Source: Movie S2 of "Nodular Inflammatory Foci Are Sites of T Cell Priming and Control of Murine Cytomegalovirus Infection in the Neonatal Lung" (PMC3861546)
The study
The authors infect the airways of newborn C57BL/6 mice with reporter MCMV and examine infected cells and immune cells in the lung. Nodular inflammatory foci (NIFs) are their name for groups of neighbouring infected cells with associated immune infiltrate.

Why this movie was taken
To film transferred T cells in different lung locations and at different times. Mice infected with MCMV-3D, which encodes mCherry and the SIINFEKL peptide, received naïve GFP-expressing OTI CD8+ T cells, whose receptor recognises SIINFEKL. Explanted lung slices were imaged live by 2-photon microscopy. Red: infected cells (mCherry); green: OTI T cells; blue: second harmonic generation (SHG), a label-free signal. Two scenes: scene 1, 1 day after transfer, includes peribronchial T cells and a NIF; scene 2, 4 days after transfer. Z-stacks were taken every 20–30 s. The last frame shows a 20 µm scale bar, a 19 min clock and the label 10fps; the first frame shows no clock.

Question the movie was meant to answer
How do the T cells move and where are they found relative to infected cells, and does this differ with location or time after transfer?

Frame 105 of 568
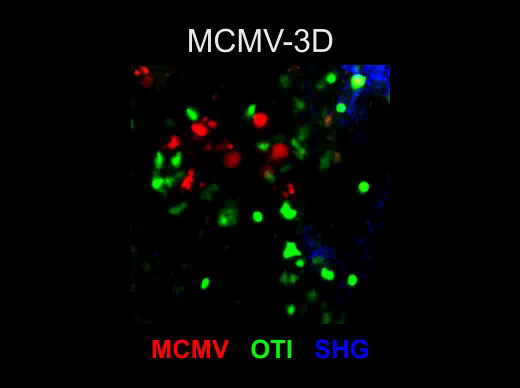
Cytomegalovirus-infected lung cells are sharing tissue with CD8+ T cells able to recognise them. MCMV-3D makes its host cells produce mCherry and SIINFEKL; cells that present this peptide on MHC class I can engage the OTI receptor. Naïve T cells normally circulate through lymphoid organs and are primed there by dendritic cells, so the experiment probes whether they also reach infected foci in the neonatal lung and slow or stop there. T cells usually crawl with a polarised, elongated shape and tend to round up or flatten against a cell when antigen holds them.

Here infected cells form a loose cluster, consistent with a NIF. Several are large and round, as expected of cytomegalic infection, while smaller mCherry-positive pieces could be cell fragments, material taken up by phagocytes, or parts of cells cut by the imaging volume. OTI cells border the cluster, a few directly beside infected cells, but many lie apart, some near SHG-positive matrix, probably collagen around an airway or vessel. They therefore have access to the focus without being confined to it, only 1 day after intraperitoneal transfer according to the opening title cards. Their shapes range from round to elongated and irregular, suggesting mixed motility, but a single frame cannot show movement, recognition or killing.

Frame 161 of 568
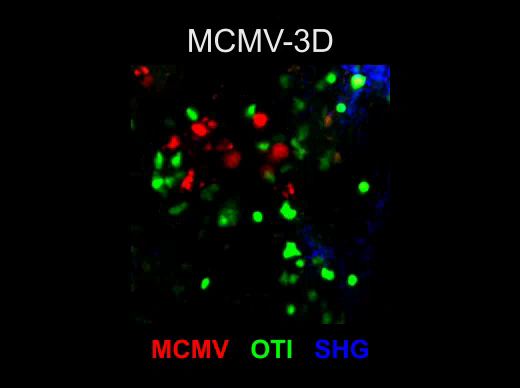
The T cells occupy two neighbouring compartments: the infected focus and the tissue around a bronchus. No cell changes position or shape over this interval, because the movie is held on one time point while the authors outline the structures, so the stillness says nothing about T cell arrest.

The outlines confirm the NIF and settle that the SHG-positive matrix belongs to an airway, whose wall nearly touches the focus. That closeness fits virus delivered through the airways, though it does not show where infection began. The pairing of a NIF with peribronchial T cells is what scene 1, 1 day after transfer, was taken to compare.

OTI cells inside the NIF lie within reach of several infected cells, whereas those along the bronchus have few or no mCherry-positive neighbours. If antigen is what holds T cells, the NIF cells should move less. Several OTI cells fall within the bronchus outline, some elongated or irregular and a few round; they could be in its wall, its lumen, or tissue above or below it in depth.

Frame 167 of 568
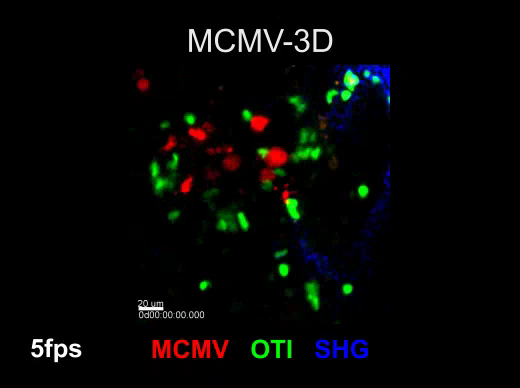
The T cells split into those that keep their place beside infected cells and those that change position. The clock now reads zero, so the held image probably came from later in the recording; comparing the two gives displacement, but no speed or direction.

The large infected cells keep nearly the same arrangement, as expected of cells anchored in tissue. The OTI cells touching two of them, and the group on the focus's far flank from the airway, sit in similar places at both times. Such persistence fits antigen holding them, but returning or replacement cells would look the same. T cells along the bronchus are arranged differently, some elongated as crawling cells usually are, though a small change in focal depth, suggested by the altered SHG, could contribute.

SHG now traces the bronchial wall more continuously, and one round OTI cell inside it has hardly moved. It is probably in the epithelium or lumen, perhaps not crawling.

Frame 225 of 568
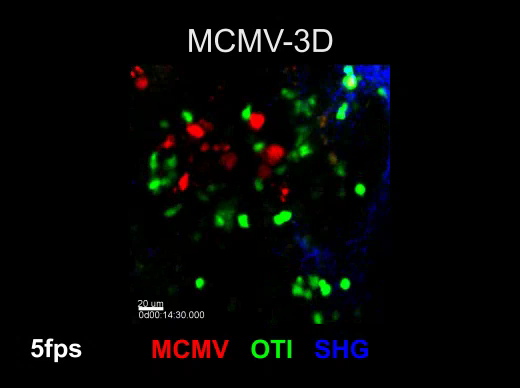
T cells in the infected focus mostly hold their positions for 14.5 minutes, while those along the bronchial wall keep rearranging, so motility does differ by location here. OTI cells beside the large infected cells, and the group on the focus's far flank, change shape without leaving, which fits local probing under antigen restraint. The peribronchial cells change arrangement every few minutes and end in a loose group straddling the far end of the bronchus outline; they are probably crawling, though I cannot follow each one.

Contacts are not all permanent. Near the wall, T cells touch small infected pieces, resolve into two bodies by 7 minutes, and have pulled away by 14.5. An OTI cell that began against a smaller, dimmer infected cell also draws a few micrometres off after about 5 minutes. The pieces and infected cells all remain. From about 6 minutes the largest infected cell, the dimmer one and another with no visible T cell on it fade together, which points to a shift in depth, so no killing is evident.

Antigen is not the only explanation for stillness: the round OTI cell inside the bronchus, and another well away from the focus, barely move without visible infected neighbours.

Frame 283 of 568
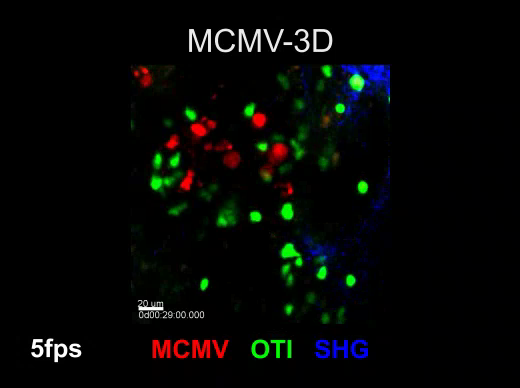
The two behaviours persist to 29 minutes, so restraint in the focus outlasts brief contact. OTI cells beside the large infected cells and on the far flank still change shape in place, as expected of T cells probing while held by antigen. At the far end of the bronchus, OTI cells repeatedly gather and separate, and by 29 minutes several lie just outside the outlined wall, along the matrix edge on the focus's side. That probably reflects crawling, though attraction to the focus is unproven. Location is not the whole rule: one round peribronchial cell hardly moves.

The most informative contact is on the smaller, dimmer infected cell beside the largest one. An OTI cell lying a little way off returns to touch it by about 21 minutes, and by 29 its signal covers part of the remaining mCherry. This could be tighter engagement, but overlap in depth would look the same. The infected cell's mCherry had already risen again at 18–22 minutes, and an infected cell with no T cell on it recovered by 24, so depth changes move these signals and damage need not be invoked. The large infected cells remain intact.

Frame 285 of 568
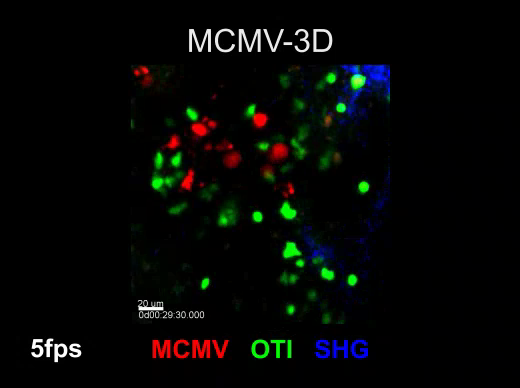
Over just 30 seconds, the OTI cells near the airway crawl and remodel while those in the focus stay put, so the contrast in motility shows even on the timescale of single steps. After allowing for a small drift shared by the whole tissue, a cell beside the lower airway matrix has moved about 4 µm and become two-lobed. One near the upper matrix appears displaced by about 6 µm, if it is the same cell. Both fit ordinary T cell crawling, probably driven by actin. Just below the infected fragments, an OTI cell goes from compact to bent with little net movement, as in probing or turning, though two overlapping cells could look the same.

OTI cells touching the large infected cells hold their contacts. In the overlapped, dimmer infected cell, mCherry is still visible beside the T cell signal. That favours overlap or continuing contact over loss of the target, and no killing is evident.

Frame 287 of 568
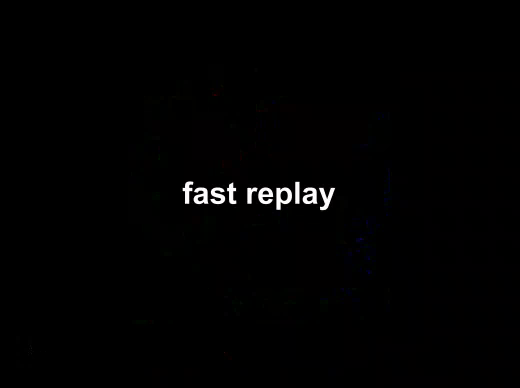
No new behaviour of the T cells or infected cells can be read here: the recording stops at 29.5 minutes, and a title card announces a fast replay. The loss of all mCherry, GFP and SHG signal is an edit, not death or departure of cells. In the last tissue image, OTI cells still border the large, mCherry-positive infected cells, so the first pass ends with those contacts in place and no evident killing.

If the replay covers the same half hour, it adds no independent evidence, and quicker-looking motion will reflect playback, not faster crawling. Compressing time may still help separate peribronchial cells that travel from those that wobble in place, and show whether the cells in the focus stay put throughout. It cannot show that SIINFEKL recognition causes the restraint; that would need a comparison, such as virus lacking the peptide.

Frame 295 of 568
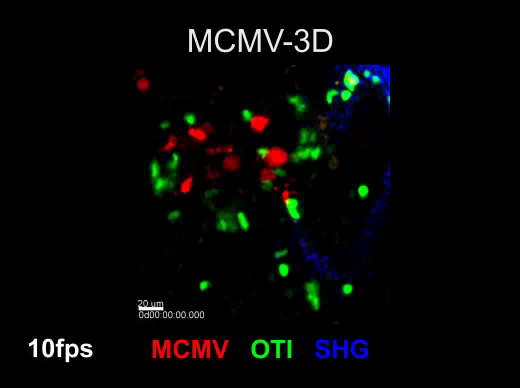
The same T cells and infected cells are back at time zero, so their reappearance is the start of the replay, not recovery or new arrival. No new motion can be read yet, but this starting state anchors what follows.

OTI cells already touch several infected cells when recording begins, so those contacts formed earlier and their full duration is unknown. The dimmer infected cell beneath the large one starts with OTI cells at its side and underside and most of its mCherry exposed; the later overlap therefore developed during the recording, through T cell movement, a change in the target, or a shift in depth.

The OTI cell against the small infected pieces shows a spot of mixed signal at the contact, which could be close apposition or overlap in depth. A few dim bodies along the airway wall carry both signals throughout and are probably autofluorescent cells, perhaps macrophages, rather than T cells that have taken up viral material.

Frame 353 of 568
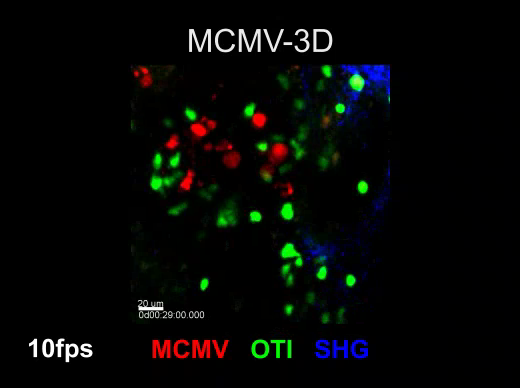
The replay covers the same half hour, so it adds detail rather than independent support: restraint appears local, changing within a few cell widths. OTI cells touching the large infected cells and on the focus's far flank mostly jostle in place; in the NIF only about 7% of tracked 2-minute intervals carry a cell more than 4 µm, against about 40% in and beside the bronchus outline. OTI cells between the largest infected cell and the bronchus repeatedly regroup and end more dispersed.

At the far end of the bronchus, the OTI group advances only about 25–30 µm toward the focus's side after 14.5 minutes, though cells merge and cannot be followed with certainty. That averages about 2 µm/min, well below the single steps seen earlier, and fits a winding search better than a direct run toward a signal.

The pair that left the infected pieces merges into one compact outline by 29 minutes, probably by contact or overlap. The dimmer infected cell loses about half its mCherry by 15 minutes, but an infected cell with no T cell on it fades by a similar fraction and then recovers, so the fall to 15 minutes is best explained by depth. The dimmer cell brightens briefly too, then ends low under the OTI overlap, so damage is not shown.

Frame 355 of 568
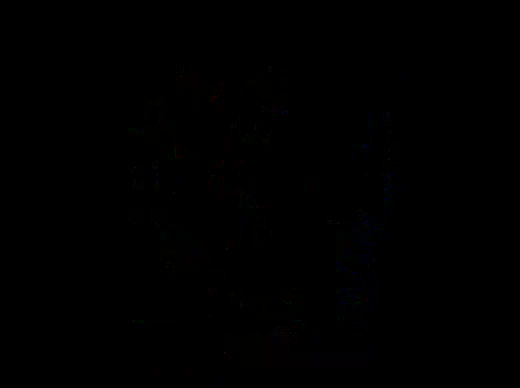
Nothing new can be read from the T cells or infected cells: tissue imaging ends again at 29.5 minutes, and the loss of mCherry, GFP and SHG signal together is an edit. The last 30 seconds repeat the same steps as the first pass, with the OTI cell near the infected fragments bending and the cell by the airway matrix becoming two-lobed. That confirms one recording shown twice, not a second test of the motility difference.

Scene 1 therefore ends with OTI cells still beside large, mCherry-positive infected cells and no clear killing. At 1 day after transfer that is not surprising: naïve CD8+ T cells usually need several days of priming and division to become potent killers. Contact this early may itself be part of priming, since NIFs have been described as ectopic sites of T cell priming, with antigen-presenting cells probably cross-presenting viral peptide there (PMC6719013). An unlabelled antigen-presenting cell could thus be what holds some of these T cells. The day 4 scene should be a better test of effector function, through T cell number, shape and the survival of contacted targets.

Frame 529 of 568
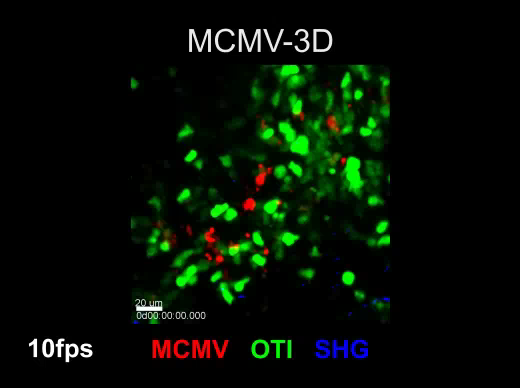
At 4 days after transfer, OTI cells crowd around infected material and keep moving through it, a picture that fits a maturing T cell response. Title cards introduce this as scene 2, a different field, so the contrast with scene 1 is between sites, not a change followed in the same cells. OTI cells cover about 20% of the field, against about 6% on day 1. Antigen-driven division, known in this neonatal model (PMC6719013), plus recruitment probably explain the density, though local variation could contribute. Paired or larger OTI outlines may be activated blasts, recent daughters or simply touching cells.

A full 19.5-minute pass plays before the clock returns to zero for a replay. During it many OTI cells crawl or reshape while others keep their places: about 30% of linked 2-minute intervals exceed 4 µm, although identities can be swapped in such a crowd. Contacts with infected material form and end, and OTI signal comes to overlie several mCherry bodies in the second half.

Large round infected cells are missing here; mCherry sits in irregular pieces, several bordered or overlapped by OTI cells. Killing followed by fragmentation or phagocyte uptake could produce this, but so could sectioned cells or a less infected site. No body is seen to be destroyed, and some have no touching OTI cell. Sparse SHG suggests little collagen nearby.

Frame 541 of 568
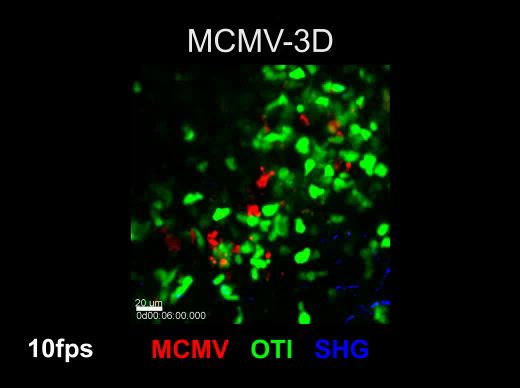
In the replay of the day 4 scene, individual OTI cells can be followed reaching infected material. Beside the round infected body, two OTI cells that began as a pair come apart: one stays nearby while the other extends toward the body, touches it from about 3.5 minutes and slides along its edge. A third OTI cell starts about 6 µm away on the other side and closes the gap steadily, touching the body by about 4.5 minutes. Two T cells thus converge on one target within a minute or so of each other. That fits search followed by contact, although mutual depth overlap could imitate touching.

Away from infected material, a round cell near the matrix appears to travel almost 20 µm in the first minute, trailing a thin tail, if it is the same cell, and then drops out of the imaged depth. Another crawls about 10 µm in 6 minutes, so speeds vary widely.

One large OTI outline also resolves into separate bodies, showing that some apparent blasts were touching cells. The main infected bodies keep their mCherry, so no killing is evident; smaller pieces are increasingly overlain by OTI signal, but shifting SHG suggests changing depth.

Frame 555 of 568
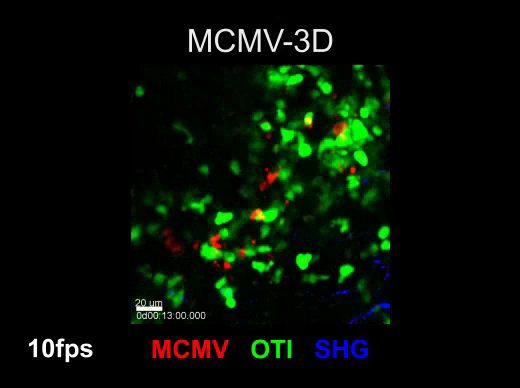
The day 4 OTI cells move between brief and lasting contacts while surrounding cells keep crawling. Beside the round infected body, the OTI cell that arrived first from one side leaves by about 7 minutes, so its contact lasted only around 3 minutes. The OTI cell on the other side stays at the body's edge for the full 7 minutes, within about 2 µm. From about 11 minutes OTI signal increasingly overlaps the body's mCherry; that could be the neighbour spreading over a target, as T cells do when antigen tightens adhesion, or a second T cell lying across it.

In the denser T cell area, an OTI cell stretches to a small infected piece by 12 minutes and overlaps it at 13, after brief weaker overlaps at about 9.5 and 11. OTI cells also gather beside another infected body as the tissue nearby thins out, suggesting local convergence, though individual routes are lost in the crowd and shifting depth could contribute.

The irregular infected body stretches out before any OTI cell lies against it, so this shape change does not require T cell attack; only from about 10.5 minutes does an OTI cell abut one end. Contacted bodies keep most of their mCherry, so no killing is evident.

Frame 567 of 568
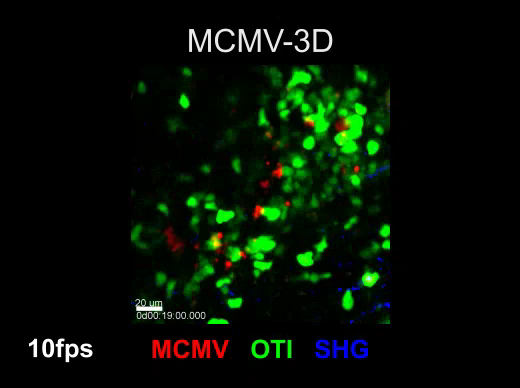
By day 4 the OTI cells sample infected material through repeated contacts, some sustained and others lasting only minutes. Over the round infected body, compact OTI signal covers much of the mCherry from 14 to 18 minutes, then most of what remains is exposed again at 19, while the neighbouring T cell stays alongside. The covering was therefore largely reversible, probably by a second cell or a T cell process. The body ends with roughly a third less mCherry than it had at the start, but it is still partly overlain and other bodies also fade, so this is not a sign of damage. The small piece in the denser T cell area is likewise covered, exposed at about 15 minutes, then covered again.

Where cells have room, an OTI cell enters the imaged volume and moves about 9 µm in the last minute, consistent with active crawling.

The irregular infected body thins at its middle and resolves into two pieces by 17 minutes, with an OTI cell against one end. Fragmentation, separating phagocytes or a depth shift could explain this. T cell access and continued search are clear; killing is not shown, and 19 minutes may be too short to exclude it.

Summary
MCMV-3D makes infected lung cells produce mCherry and SIINFEKL, and OTI CD8+ T cells can recognise any that present the peptide on MHC class I. In scene 1, 1 day after transfer, OTI cells occupied both a NIF and the tissue along a nearby bronchus. Over 29.5 minutes, most OTI cells beside the large infected cells and on the focus's far flank changed shape in place, exceeding 4 µm in only about 7% of 2-minute intervals. Along the bronchus about 40% of intervals did so, as cells regrouped. One dimmer, contacted infected cell faded, but an infected cell with no T cell on it faded similarly and recovered, so a depth shift explains most of this.

In scene 2, 4 days after transfer, OTI cells covered about three times more of the field and infected material was smaller and more fragmented, probably reflecting T cell division and recruitment. Over 19.5 minutes, some contacts lasted, others ended within minutes, and many cells kept crawling. One infected body was largely covered from 14 to 18 minutes, then exposed again. Killing was not shown in either scene.

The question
The movie answers this partly. Location matters in scene 1: OTI cells in the NIF mostly stay, while many peribronchial cells rearrange (frames 167–285; the replay, 295–353, is the same recording). The rule is not absolute, because some round cells away from infected cells also barely move. By day 4, OTI cells crowd around infected material, mixing lasting and brief contacts with continued crawling (441–520, replayed at 529–567). Each time point is one field at a different site, so time and place cannot be separated. The study's companion movies supply a comparison this one lacks: foci of MCMV-2D held only one to three OTI cells at 1 and 2 days, against roughly 10 to 24 in MCMV-3D foci. If MCMV-2D lacks SIINFEKL, as the related MCMV-2DR does (PMC13128127), accumulation depends on antigen. With so few cells there, antigen-driven arrest is still not established.

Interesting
First, day 4 contacts are repeated and reversible: infected bodies are covered, then exposed with most mCherry remaining (541–567). T cells may deliver several short hits, since several are needed to kill one CMV-infected cell in vivo (PMC7179929), or targets may present little peptide because MCMV impairs MHC class I display. SIINFEKL-specific T cells proliferated in neonatal NIFs yet did not lower virus titres (PMC6719013), so weak killing would fit. I am fairly sure of the reversible overlap, unsure of the cause. Calcium and death reporters in the T cells and targets would test this.

Second, what holds the day 1 OTI cells may not be the infected cell itself. A companion movie shows OTI cells joined to infected cells through CD11c-positive cells, which are unlabelled here, and cross-presentation in NIFs has been proposed (PMC6719013). Such cells could also hold the round OTI cells that barely move away from infected cells, including one inside the bronchus outline (167–353), though those might be luminal or unhealthy. A CD11c reporter in the bronchus field, with viability and epithelial stains, would help.

Third, an irregular infected body on day 4 stretches before any OTI cell lies against it, then becomes two pieces by 17 minutes with one T cell at its end. It could be a phagocyte carrying viral material, separating cells, or fragmentation; confidence is low because depth shifts. Macrophage reporters and thinner z-sampling could distinguish these.

